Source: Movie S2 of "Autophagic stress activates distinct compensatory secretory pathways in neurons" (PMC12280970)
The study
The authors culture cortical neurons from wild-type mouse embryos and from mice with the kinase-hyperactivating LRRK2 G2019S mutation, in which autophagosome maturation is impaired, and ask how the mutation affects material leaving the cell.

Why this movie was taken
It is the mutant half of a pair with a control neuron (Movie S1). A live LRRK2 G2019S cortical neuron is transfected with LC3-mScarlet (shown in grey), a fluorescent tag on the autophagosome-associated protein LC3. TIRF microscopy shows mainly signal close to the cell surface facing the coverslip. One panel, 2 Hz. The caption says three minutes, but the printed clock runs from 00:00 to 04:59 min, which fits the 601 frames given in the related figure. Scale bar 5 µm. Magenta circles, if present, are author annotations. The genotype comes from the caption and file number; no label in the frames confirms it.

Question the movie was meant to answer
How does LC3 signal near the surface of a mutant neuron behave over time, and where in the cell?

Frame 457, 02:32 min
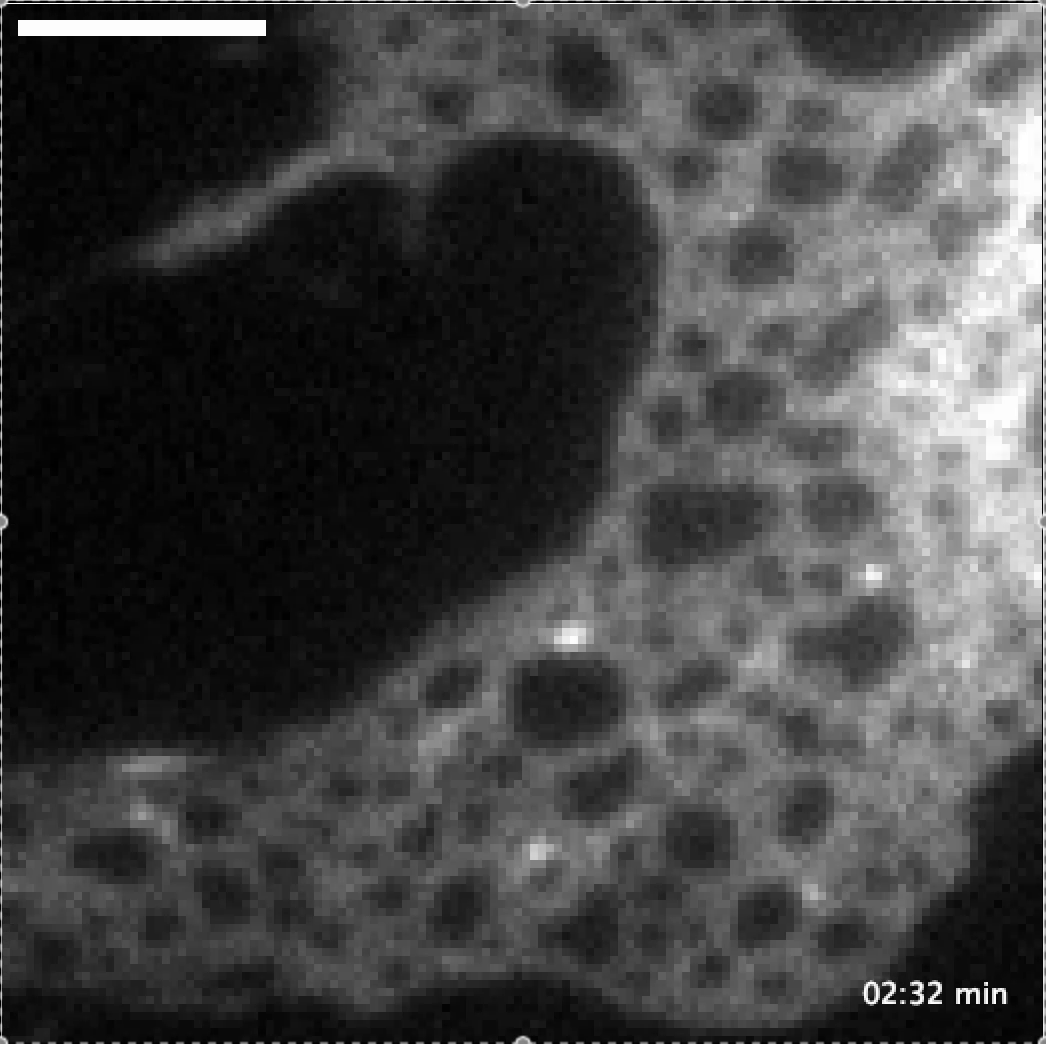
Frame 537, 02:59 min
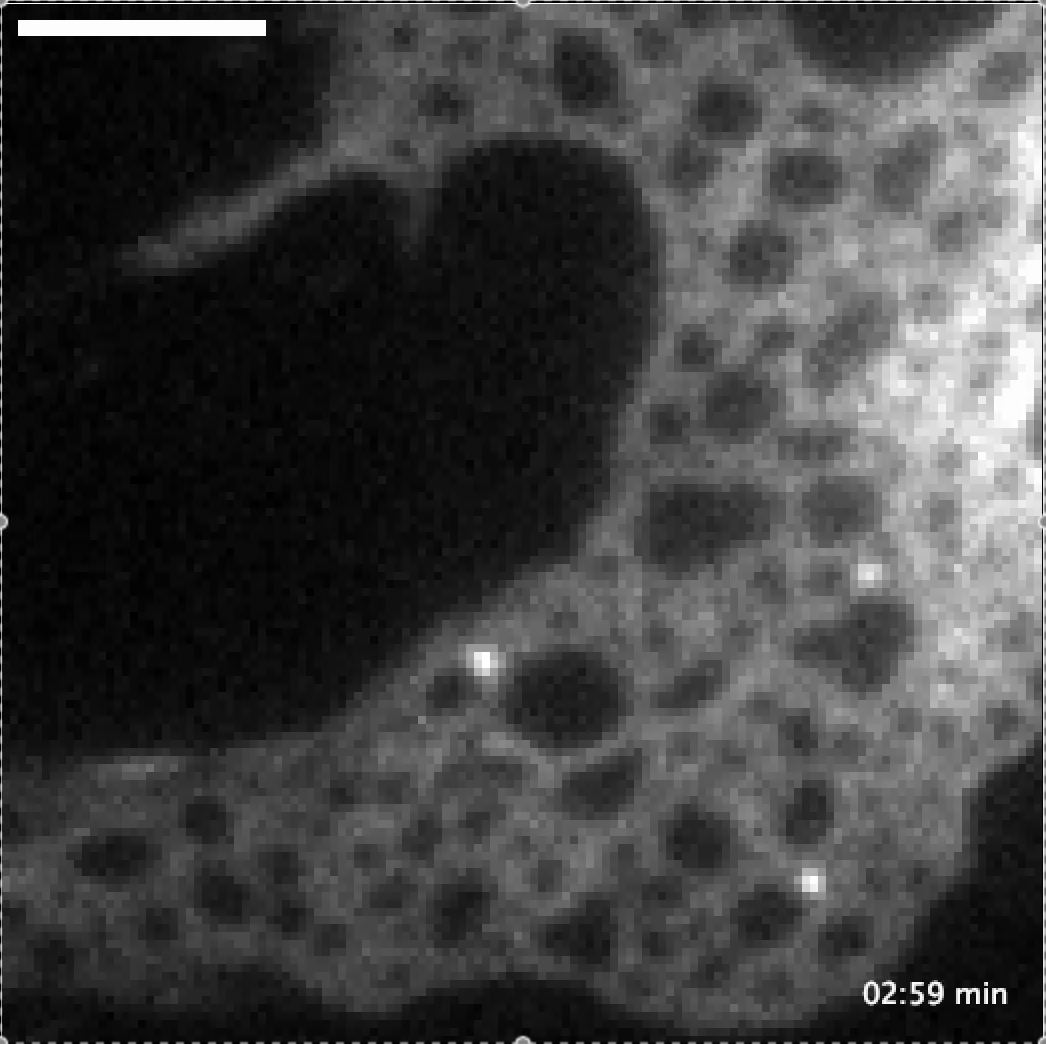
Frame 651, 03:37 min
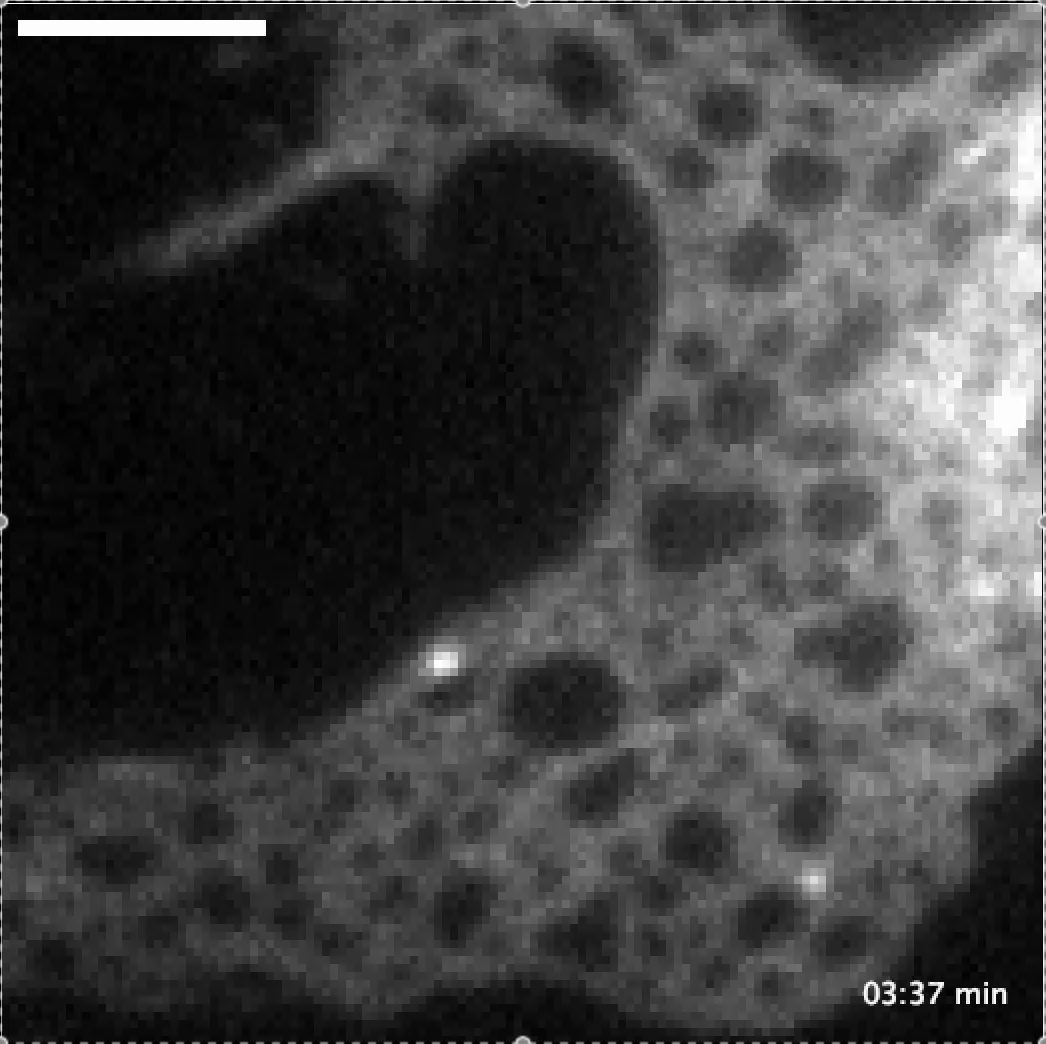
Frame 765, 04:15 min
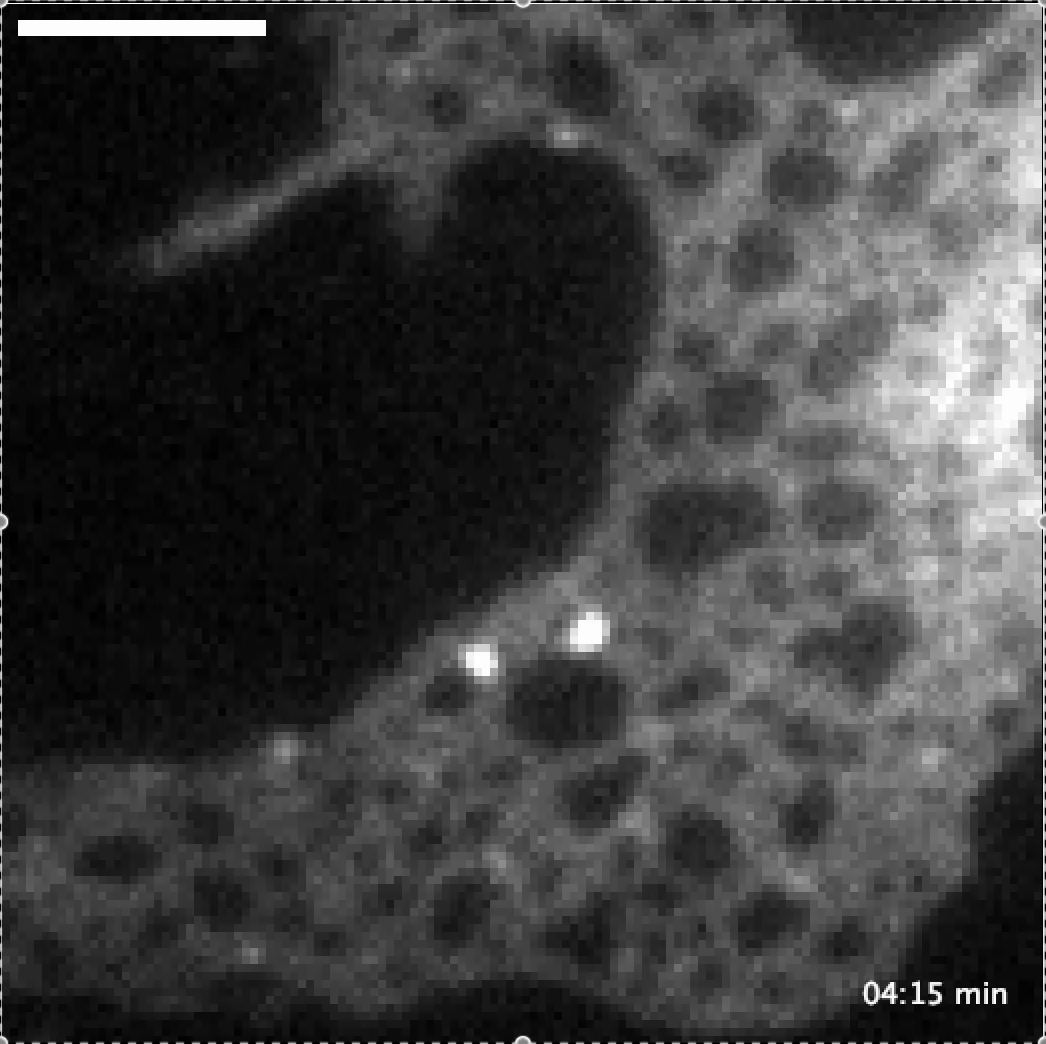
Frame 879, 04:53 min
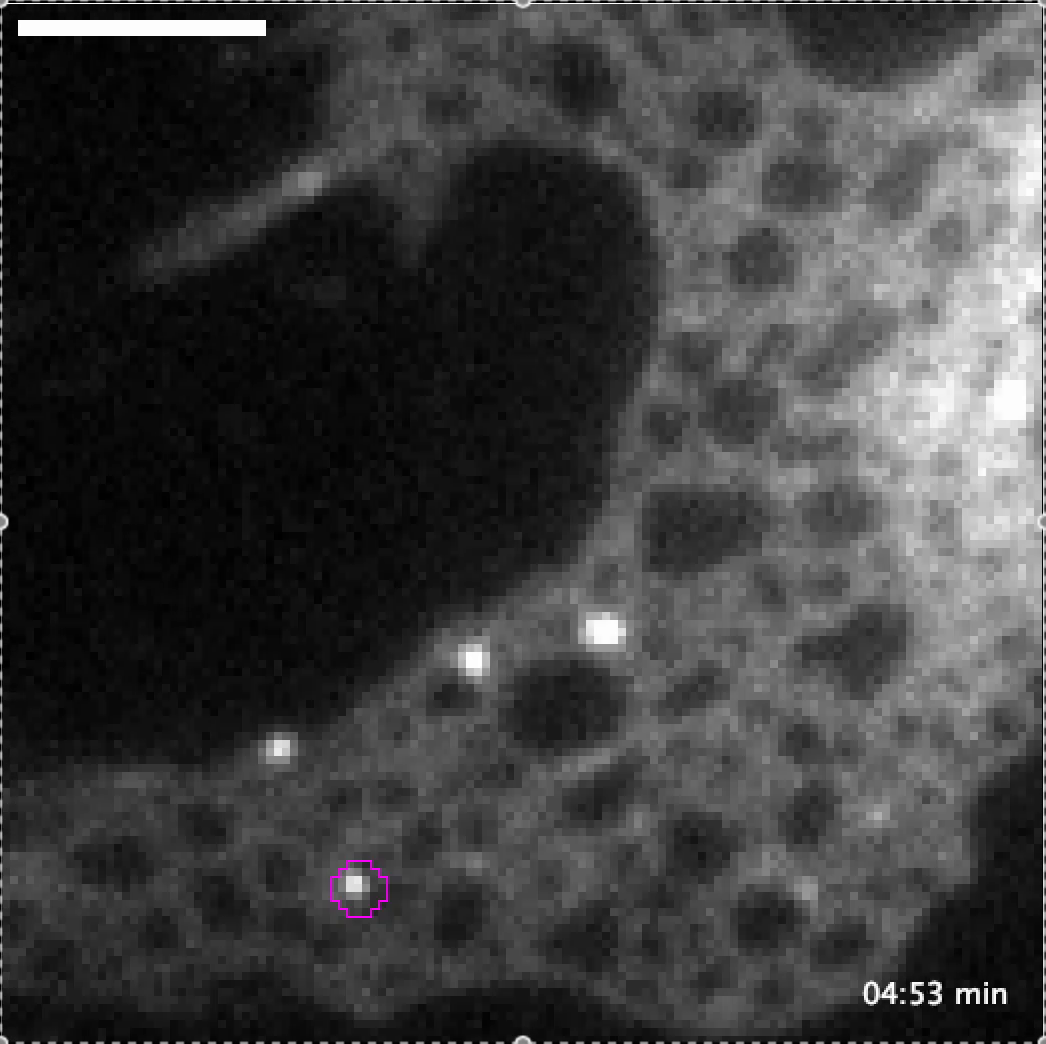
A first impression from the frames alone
LC3 organelles repeatedly stop at two parking sites reached along the concave margin. The frames show bright LC3 puncta at one flank of the large excluding area at 02:17 and 02:33, and again at 04:15-04:59. The gap on the other flank, about 2 µm away, is occupied at 02:59-03:43 and again from 03:53. The first circled burst (00:33-00:40) also lies beside the same area. Arrivals come in along the margin and stop here, while much of the broad region has no long stops. Inference: a cytoskeletal track running along the curved edge may end at tethers or a membrane contact, so the site rather than the organelle would set retention. The repeated use is visible; the mechanism is not.

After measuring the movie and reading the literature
Two parking spots, mostly one wandering organelle
In one mutant neuron, one wandering LC3 spot most likely supplied nearly all the time spent at both supposed parking places, and the three long-lasting visitors to the wider of the two are too few to show that the place itself holds organelles.

Limits come first. This is one cell, with one bright visitor at one supposed site and three or four at the other. No marker of cytoskeleton, ER or membrane distance exists, so mechanism is untested, and the statistical test would usually miss re-use by three visitors (power 0.13-0.22).

LC3 labels autophagosome membranes; in TIRF its bright puncta stand out over a dim cytosol pierced by dark areas. The reader proposed two fixed parking sites beside the largest dark area, fed along the concave cell edge. Bright puncta do occupy the upper/right flank for 24% and the left gap for 41% of the movie.

Following them shows who was there. A punctum entering at 399-403 shuttles along the flank and moves into the gap at 513-525. In all 22 kept frames from 499 to 541 only one bright peak is present, and no step exceeds 0.5 um. Thereafter the gap holds a punctum to the end. Around 690 it dims below the detection cut-off for two kept frames, then brightens in place. The simplest reading is one organelle changing depth, although replacement is not excluded. The gap therefore gives no good evidence of repeated arrival.

The flank received four visits by at least three organelles: 101-119, 399-523, 701-709 and 753-899. Only the 701-709 visitor followed the edge; two came from the interior side and one appeared nearly in place. Stops of 34-127 s occurred at five other places.

With broken tracks joined, the densest 1 um neighbourhood is unremarkable (p=0.16-0.22 for stops of at least 4 s, 0.89 for at least 10 s). Against my reading, a test aimed only at the flank gives p=0.003-0.033, but the flank was selected by looking. The earlier apparent clustering (p=0.033, 0.004) counted one organelle several times. Local cytosol brightness is ordinary (58th and 45th percentile), giving no sign that close coverslip contact explains the stops. Drift is 0.18 um in total.

I favour bidirectional movement with pauses in a narrow channel (about 70%, inference). A retention zone at the flank remains possible (about 15%).

The paper describes LC3 enrichment at compartment scale, including Figs 4G, 6E and S4A, but no re-used site. Movie S1 does not replicate it: clustering vanishes when its large LC3 bodies are masked (p=0.26). The nearest opened precedent, lysosomes stalling at dendritic actin patches (PMC6669925), has the marker and sample size missing here.

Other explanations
1) Real retention zone (tether or track end) at the flank. For: 3 to 4 visitors, directed post-hoc p=0.003-0.033. Against: search-corrected p=0.16-0.89; stop positions span about 1.2 um; one visitor reverses and one streak passes. No label to test it. About 15%.
2) Closer membrane-coverslip contact. For: puncta dim and brighten in place. Against: median cytosol brightness is ordinary, 58th percentile at the flank and 45th at the gap; brightness is only a proxy for depth and cytosol thickness also contributes. About 10%.
3) Fusion hot spot. For: authors circle 101-119 here. Against: 1 of 4 flank visits is circled; that spot is gone between 119 and 121 with no visible spread; two others arrive moving and persist. About 4%.
4) Drift or focus. Against: total drift 0.18 um versus moves of 1-2.5 um. About 1%.

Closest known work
Nearest opened paper: PMC6669925 (passages): dendritic lysosomes stall at F-actin patches, tested with shifted masks; myosin Va as tether. Same: place-determined stalling of neuronal organelles. Differs: lysosomes, actin imaged, many dendrites. Left as new: nothing established; LC3 puncta at a flank of an excluding area would be a new case only if it repeated.
PMC12280970 (source, passages): compartment-scale enrichment of LC3 events; no individual-site test.
PMC11253543 (passages): neuronal secretory autophagy of alpha-synuclein, RAB8A; the passages read describe no release sites.
PMC4906411 (abstract only): ER contacts retain late autophagosomes. PMC8302662 (abstract only): ER-lysosome contacts before the axon. PMC5399970 (abstract only): cortical microtubule capture and exocytosis.

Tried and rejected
Unjoined tracks gave p=0.033/0.004, rejected because one organelle was counted several times. Directed flank test p=0.003-0.033 is reported but not used as proof because the site was picked from the same movie. My earlier statement that clustering is 'no higher than random' was too strong: power is 0.13-0.22 for three visitors. My earlier account of a drift step near 461-481 is withdrawn. A check failed and was replaced by; a check's low-threshold tracks include cytosol noise and were not used for the counts. S1 clustering rejected as a replicate because it goes when bright bodies are masked. Cannot be run here: microtubule, actin, ER or exocyst labels; more mutant neurons; true membrane-coverslip distance.

